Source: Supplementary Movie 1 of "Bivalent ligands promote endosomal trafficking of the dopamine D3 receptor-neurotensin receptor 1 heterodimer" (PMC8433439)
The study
The authors use ligands made of a dopamine receptor pharmacophore joined by a flexible spacer to the neurotensin receptor agonist NT(8-13), and test in transfected HEK cells how they bind and affect D3R and NTSR1.

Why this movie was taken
It follows D3R and NTSR1 at the single-cell level in live HEK293SL cells expressing D3R-Nluc (luciferase, BRET donor) and NTSR1-mVenus (BRET acceptor). The substrate coelenterazine 400a (10 µM) makes the donor emit light. The ligand 1d (dopamine agonist pharmacophore, 88-atom spacer; 10 nM) was added 4 min after recording began. Colour is the BRET ratio (acceptor counts divided by total luminescence, pixel by pixel), from 0.05 (blue) to 0.4 (red); it reports donor-acceptor proximity or orientation, not two separate dyes. Brightness probably follows luminescence, but this is not stated. Images are corrected for photon-counting saturation and denoised. Single panel; one frame per 60 s, played at 5 frames/s (300x), 39 frames. No clock or scale bar is visible in the two frames checked.

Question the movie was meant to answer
Does the BRET signal between D3R and NTSR1 change after 1d is added, and if so, when and where in the cells?

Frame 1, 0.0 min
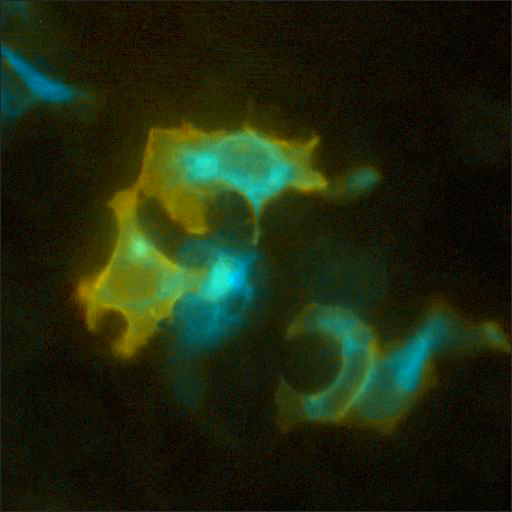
These HEK cells co-express two G protein-coupled receptors: D3R, which normally couples to Gi/o and lowers cAMP, and NTSR1, which mainly couples to Gq and raises calcium. Nluc on D3R oxidises coelenterazine 400a and passes energy to mVenus on NTSR1 only when the two lie within roughly 10 nm and are suitably oriented. Ligand 1d carries a dopamine agonist head and NT(8-13) on one long spacer, so it could bridge neighbouring receptors; the experiment asks whether it raises their proximity, and where.

No ligand is present yet, so this is the basal state. Receptors at the cell borders and thin protrusions, where plasma membrane dominates, already give an intermediate-to-high ratio, so some D3R and NTSR1 sit close together there. That could reflect pre-formed complexes or chance encounters in a crowded, overexpressing membrane. Bright patches beside the rounded, dimmer nuclear region of the upper cell have a low ratio; they are probably D3R-Nluc in the ER and Golgi, with little mature NTSR1-mVenus nearby. The cells also differ: the lower-left cell has a higher ratio throughout, whereas its neighbour and the elongated cells are low, as expected if transfection gave each a different acceptor-to-donor balance. Each cell must therefore serve as its own baseline.

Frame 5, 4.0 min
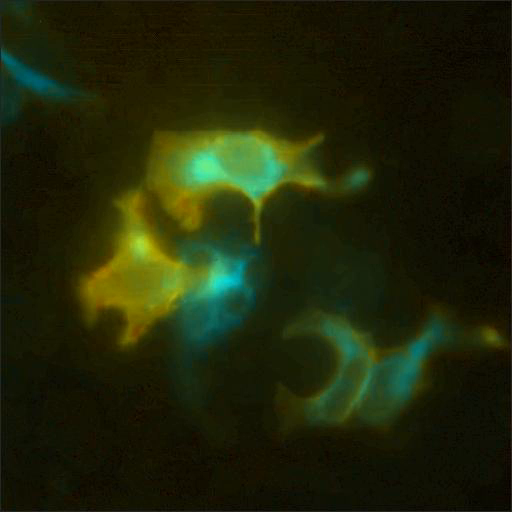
D3R and NTSR1 hold a steady basal proximity for the first 3 min: each cell keeps its own ratio and pattern, and cell edges stay where they are, so substrate turnover alone is not driving the BRET signal. Between 3 and 4 min, when 1d is due to be added, the ratio steps up in every measurable cell. The rise is clear through the lower-left cell's body and around and over the upper cell's nucleus, but the low-ratio neighbour and the elongated pair rise too.

Rapid bridging or agonist-induced rearrangement of surface receptors could begin this fast. The rise over the nucleus need not mean 1d got inside, because in a widefield view the plasma membrane above and below the nucleus adds to the signal there. However, cell borders blur in the same frame and the surrounding haze brightens, so addition probably disturbed focus or light scatter across the whole field. A step shared even by the dark surroundings is only provisional evidence for a ligand response; it would be strengthened if it persisted in some cells and not others.

The cells' outer edges also begin to draw in slightly, too little yet to separate retraction from blur.

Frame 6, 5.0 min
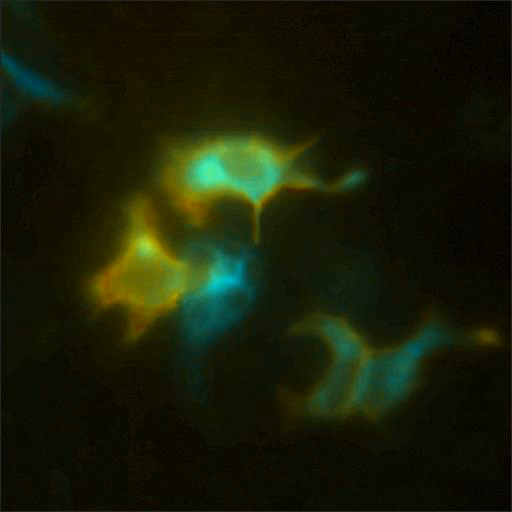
The cells start to pull in their edges within about a minute of the due addition of 1d, while D3R and NTSR1 mostly keep the proximity signal they had at 4 min. The flat sheet on one side of the upper cell shrinks, the lower-left cell's corners draw in, and the elongated pair's thin margins fade. Actomyosin contraction would suit this speed: in HEK293 cells, another receptor, GPR55, activates RhoA within about 1 min and causes rounding (PMC9504244). NTSR1 could do the same through G12/13, but the frames do not report RhoA. Borders are still soft, so blur exaggerates the loss of thin edges, although the upper cell's downward process stays crisp.

The lower-left cell keeps its raised ratio through the body and at its tapering margins. The low-ratio neighbour's internal pool is already back at its starting value, and the upper cell's perinuclear pool has begun to slip back. Part of the 4 min step was therefore probably a passing optical disturbance, and one more minute is too short to say how much is a ligand response.

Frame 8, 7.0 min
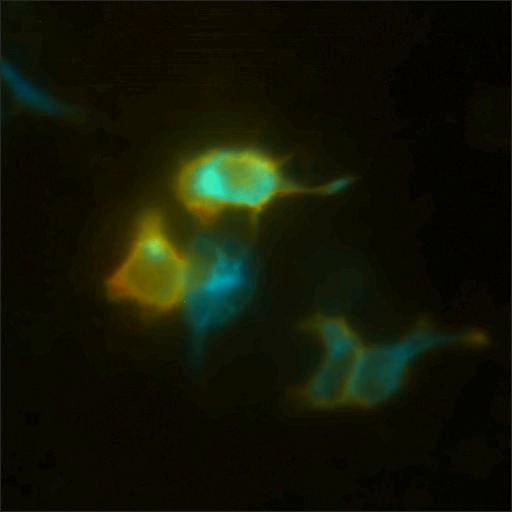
The cells are now retracting fast: the cluster covers a little over half the area it held at 3 min. The upper cell loses most of its flat side sheet and becomes oval, the lower-left cell loses its downward extension, and the elongated pair's curved cell draws in the arms that embraced a dark round space. Focus does not explain this, because borders have sharpened again while the retraction continues, and the neighbour's internal pool has not moved, which excludes a general drift or magnification change. Contraction through NTSR1, RhoA and myosin would fit, as would a shock from the added solution.

The D3R and NTSR1 proximity signal now separates by cell and compartment. It stays high along the upper cell's rim and across the lower-left cell, which keeps its gain. The upper cell's perinuclear pool has slipped most of the way back toward its value before addition, the elongated pair has given back part of its step, and the neighbour is no higher than it began. So much of the 4 min step was probably blur and haze, and only the lower-left cell yet shows a convincing lasting rise. High-ratio borders fit surface receptors held together by 1d, but they were high before addition too.

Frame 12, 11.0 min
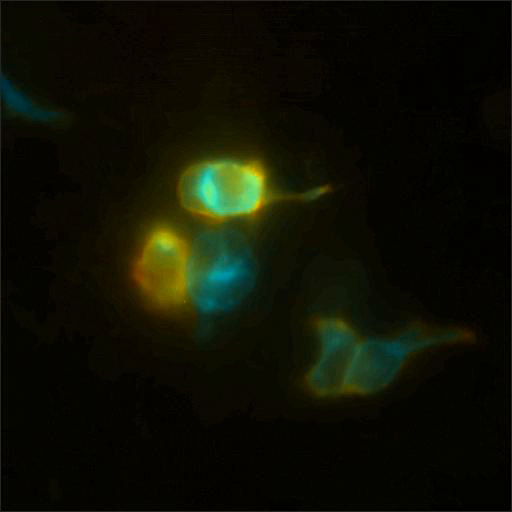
The three clustered cells finish most of their rounding while the D3R and NTSR1 proximity signal starts a slower climb. The cluster now covers about half its area before addition, and shrinkage has slowed sharply. The lower-left cell goes from triangular to oval, its left corner retracting steadily over the four minutes. The low-ratio neighbour draws in its tail, and the upper cell loses the remains of its side flap and downward process. The far cell's tip, which hardly moved in the first minutes, now recedes too.

Actomyosin contraction, perhaps through NTSR1, G12/13 and RhoA, is a plausible cause; neurotensin activates G12/13 and RhoA signalling in muscle stem cells (PMC11251043). But the low-ratio neighbour rounds too, so rounding does not need a high BRET ratio; buffer or substrate stress could also loosen adhesion.

Ratio edges up in the lower-left cell and over the upper cell's body, and rises most visibly at the upper cell's pole near its long process, whereas its perinuclear pool gains little. Ligand-bridged surface receptors would fit, as would membrane gathered by retraction. The contact between the elongated cells holds its ratio.

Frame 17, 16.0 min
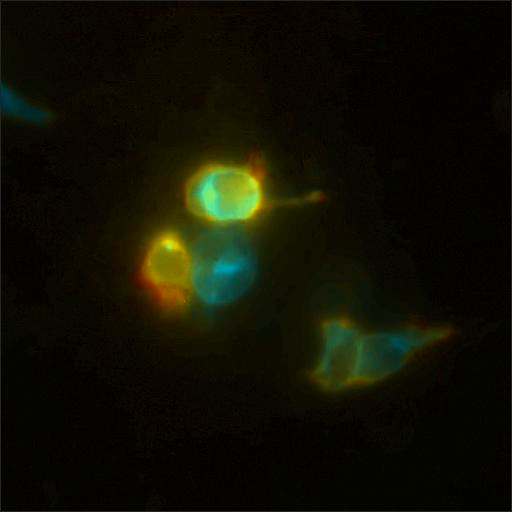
The D3R and NTSR1 proximity signal now climbs in three cells, while the cluster's outline barely shrinks further: shape change alone is therefore a poor explanation for this rise. The highest values are at membrane-rich edges. In the lower-left cell, high ratio spreads along the outer flank; a lobe pushes out below at 12 to 13 min, then draws in, and by 16 min it sits near the top of the scale beside the rounded body. The upper cell gains a small high-ratio protrusion at one pole, and the knob on its thinning process changes from low to high. Such regions hold mostly plasma membrane and little ER or Golgi, so 1d-bridged surface receptors fit well, though dim edges give less certain ratios.

The interior gains as well. The upper cell's perinuclear crescent rises clearly, at least as much as its rim, and the curved cell of the elongated pair also gains ratio through its body. Endocytosed receptor pairs could contribute, since agonists internalise NTSR1 in HEK293 cells (PMC9745132), but D3R itself rarely internalises (PMC10095578) and I see no vesicles moving inward. Bridged membrane above and below the nucleus is the simpler guess. The neighbour's internal pool stays low, although scarce acceptor could mask a response.

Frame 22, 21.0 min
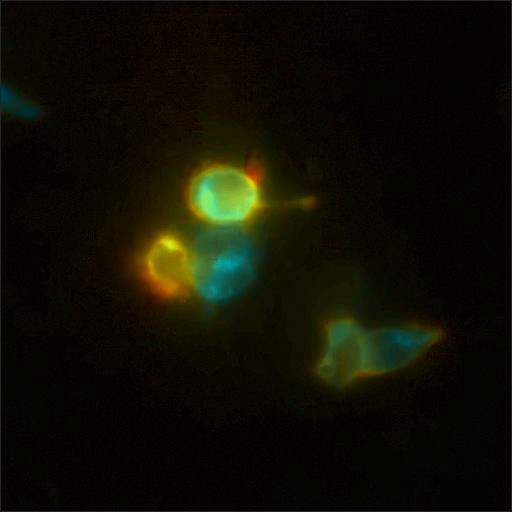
The D3R and NTSR1 proximity signal is slowing toward a plateau, as expected if most ligand-accessible pairs have formed. The lower-left cell keeps its high ratio while its lobe shrinks into a rim; the extreme values on its flank fade from 17 to 20 min and return by 21 min, with no sustained trend. The upper cell's perinuclear crescent gains until about 19 min, then pauses, and stands out less from the rest of the cell. The curved cell of the elongated pair finishes most of its own gain, along its contact as well as in its body, while its partner's internal pool stays low. Internalised receptor pairs or overlying membrane remain possible inside the cells, with no visible vesicle traffic to decide.

The upper cell's polar protrusion stays high and becomes more compact, probably as a bleb or retraction remnant rich in plasma membrane. Its process shortens, and the tip loses some of its high ratio, so that dim site is weak evidence.

Retraction continues outside the cluster: the elongated pair draws in its tail, its curved cell forms a small ring-like bulge at one corner, probably a bleb, and the far cell's tip recedes away from the cluster. Opposite directions argue against a simple magnification change. The far cell retracts while its ratio stays low, so retraction need not require a strong BRET response.

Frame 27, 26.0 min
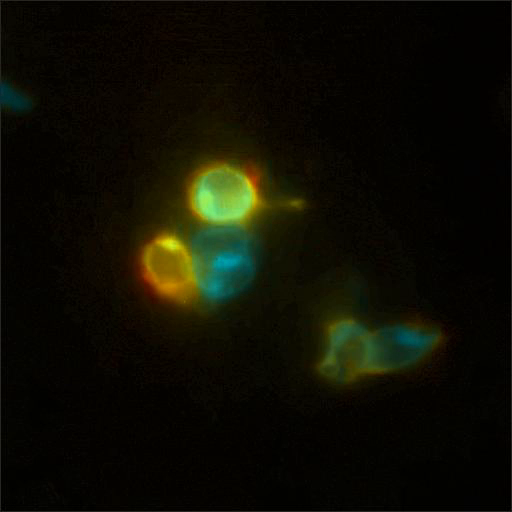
The D3R and NTSR1 proximity signal is still climbing slowly, so the approach to a plateau at 21 min was not yet complete. In the lower-left cell the ratio edges up across the body while the former lobe merges into a rounder outline. The upper cell's perinuclear crescent holds its value until about 24 min, then shifts by 26 min closer to its surroundings. The curved cell of the elongated pair keeps its earlier gain. The low-ratio neighbour's pool keeps its value, which argues against an instrument-wide drift.

At 10 nM, slow 1d binding could keep adding bridged pairs to membrane above and below the nucleus. Internalised pairs collecting near the nucleus would also fit the crescent, but no vesicles are resolved, so surface and endosomal pools cannot be separated.

Rounding continues regardless of ratio: the neighbour absorbs its residual tail, the elongated pair becomes blunter, and the far cell's tip recedes further. The upper cell's polar protrusion and process shorten; the process tip's ratio only flickers.

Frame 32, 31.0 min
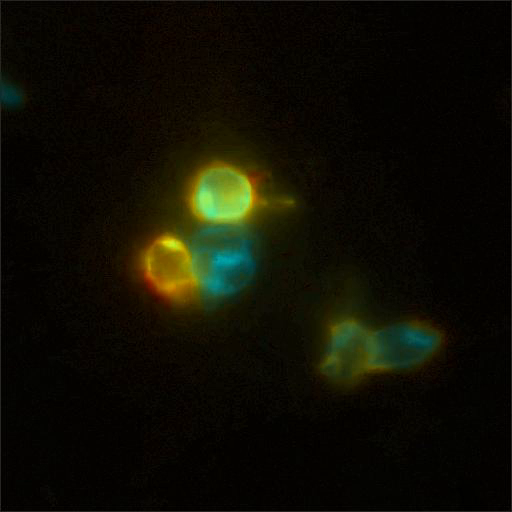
The D3R and NTSR1 proximity signal is near its ceiling in the lower-left cell, so the slow climb has mostly levelled off there: its body and outer rim stay high with only flicker. The upper cell still edges upward over and around the nucleus, while its perinuclear crescent lags and remains the lowest part of the cell. This weakens my suggestion that internalised pairs collect in the crescent. 1d-bridged receptors in the overlying plasma membrane, above a biosynthetic pool still short of pairs, fit better, though small endosomes would not be resolved.

The upper cell's polar protrusion no longer compacts; from 28 min it spreads into a wider, ragged, high-ratio flap, probably retraction membrane or a deforming bleb. The nearby process thins and shortens slightly.

The low-ratio neighbour's bright internal pool broadens, perhaps as ER or Golgi is reshaped in the rounded cell, without gaining ratio. Retraction continues slowly: the elongated pair's pointed end becomes blunter and the far cell's tip recedes.

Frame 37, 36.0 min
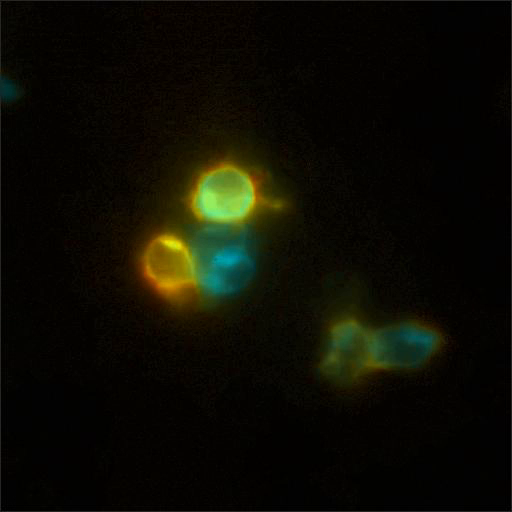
D3R and NTSR1 proximity is now evening out within the upper cell rather than rising further as a whole. The lower part of its perinuclear crescent, the lowest region at 31 min, gains a little and by 36 min nearly matches the cytoplasm around it, while the area over the nucleus eases slightly from its 32 min peak. Averaged over the cell, the ratio hardly changes. Redistribution would fit this: agonist-bound pairs moving from the surface to endosomes near the nucleus, or membrane and perinuclear pool shifting over one another as the rounded cell deforms. No vesicles are resolved, and changes this small are close to the frame-to-frame flicker.

In the lower-left cell the body stays high, but the extreme ratio on its outer flank eases from about 35 min as the old lobe thins. Membrane resorption could explain this, though similar dips came and went earlier and dim edges make the ratio uncertain.

The upper cell's rim turns uneven with small bulges, possibly blebs, and its ragged flap shrinks by 36 min. Its process shortens to a stub with a knobbed tip, as a retraction fibre being drawn in might. The neighbour stays rounded and low.

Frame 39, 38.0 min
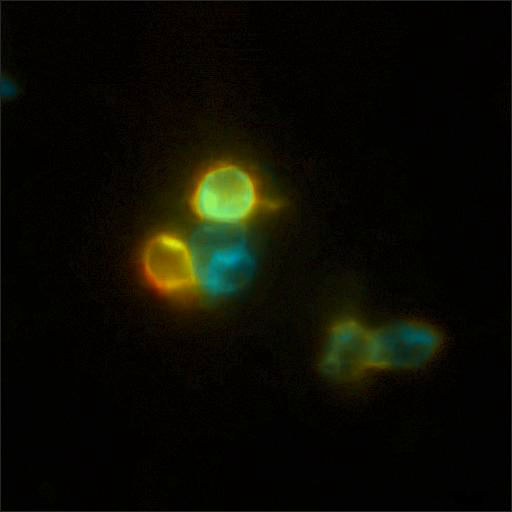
D3R and NTSR1 end the recording still in close proximity, with no decline toward baseline about 34 min after 1d addition. In the upper cell, cytoplasm and perinuclear crescent keep nearly the same ratio, with a higher rim, so the evening-out has levelled off. In the lower-left cell the outer flank is again near the top of the scale by 38 min, so the easing I reported at 36 min was probably fluctuation at a dim edge rather than loss of pairs.

The upper cell's ragged flap disappears within two minutes and its rim smooths, as resorption of a bleb or retraction remnant would produce. The low-ratio neighbour's internal pool now wraps further around its nucleus, probably reshaped ER or Golgi, without gaining ratio.

Overall, a lasting rise in three cells fits receptors bridged by 1d: the lower-left cell, the upper cell and the curved cell of the elongated pair. Ratios are highest at membrane-rich edges, but these were already high before addition, and the largest gain is over the upper cell's body. Without a vehicle or monovalent-ligand control here, agonist-driven rearrangement, internalisation and rounding remain possible contributors.

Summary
In these HEK cells, Nluc on D3R excites mVenus on NTSR1 only when the receptors are within about 10 nm and suitably oriented. Each cell held its own basal ratio for the first 3 min, already higher at membrane-rich borders than in perinuclear pools, which are probably ER and Golgi. At 4 min, when 1d was due, the ratio stepped up in every cell as borders blurred and haze brightened; by 7 min most cells had given back much of that step, and only the lower-left cell clearly kept it. Edges began to pull in at once, and by 11 min the cluster covered about half its former area. The more convincing rise came between about 7 and 18 min in the lower-left cell, the upper cell and the curved cell of the elongated pair. It then slowed, was nearly complete by about 26 to 31 min, and did not fall back by 38 min. Bridging of surface receptors by 1d fits this course, with internalised pairs or overlying membrane possibly adding to the interior gain. The neighbour rounded while its internal pool stayed low.

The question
Yes for timing, partly for place. The D3R and NTSR1 signal rises after 1d is due: a shared step at 4 min that is partly optical, then a lasting climb, mostly between 7 and 18 min. If the colour scale is linear, the whole-cell ratio goes from about 0.24 to 0.29 in the upper cell, 0.29 to 0.33 in the lower-left cell and 0.21 to 0.28 in the curved cell. The cluster's outline hardly changes between 11 and 16 min while its ratio climbs, so rounding alone is a poor explanation. The highest ratios lie at rims and protrusions, but the largest gain is over the upper cell's body. No vehicle or monovalent control is shown, so the movie supports increased receptor proximity but cannot prove bridging, or separate surface from endosomal receptors.

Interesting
First, cells retract before most of the BRET rise, and even where the ratio stays low. NTSR1 signalling through G12/13 or Gq to RhoA could cause this, as could shared stress from buffer or substrate. In HEK293 cells another receptor, GPR55, rounds cells through RhoA activated within about 1 min (PMC9504244), so the speed is plausible. I am confident of the rounding but unsure of its cause. Vehicle, the NTSR1 antagonist SR142948 and a ROCK inhibitor would test it.

Second, the upper cell's perinuclear crescent starts low and gains mainly between 11 and 19 min and again at about 24 to 26 min. Receptor pairs may be arriving in endosomes, or bridged membrane may overlie the pool. Agonists internalise NTSR1 in HEK293 cells (PMC9745132), but D3R rarely internalises (PMC10095578), so a pair entering together would be notable. I am fairly sure of the delay but not of the reason. Confocal imaging with Rab5 or Rab11 markers, with and without dynamin inhibition, would separate these.

Third, the low-ratio neighbour's internal pool never gains signal, while it spreads around the nucleus. Scarce NTSR1-mVenus is a likely explanation, but a guess. Direct mVenus excitation in each cell would show whether response follows acceptor-to-donor ratio, and ER and Golgi markers would identify the pool.

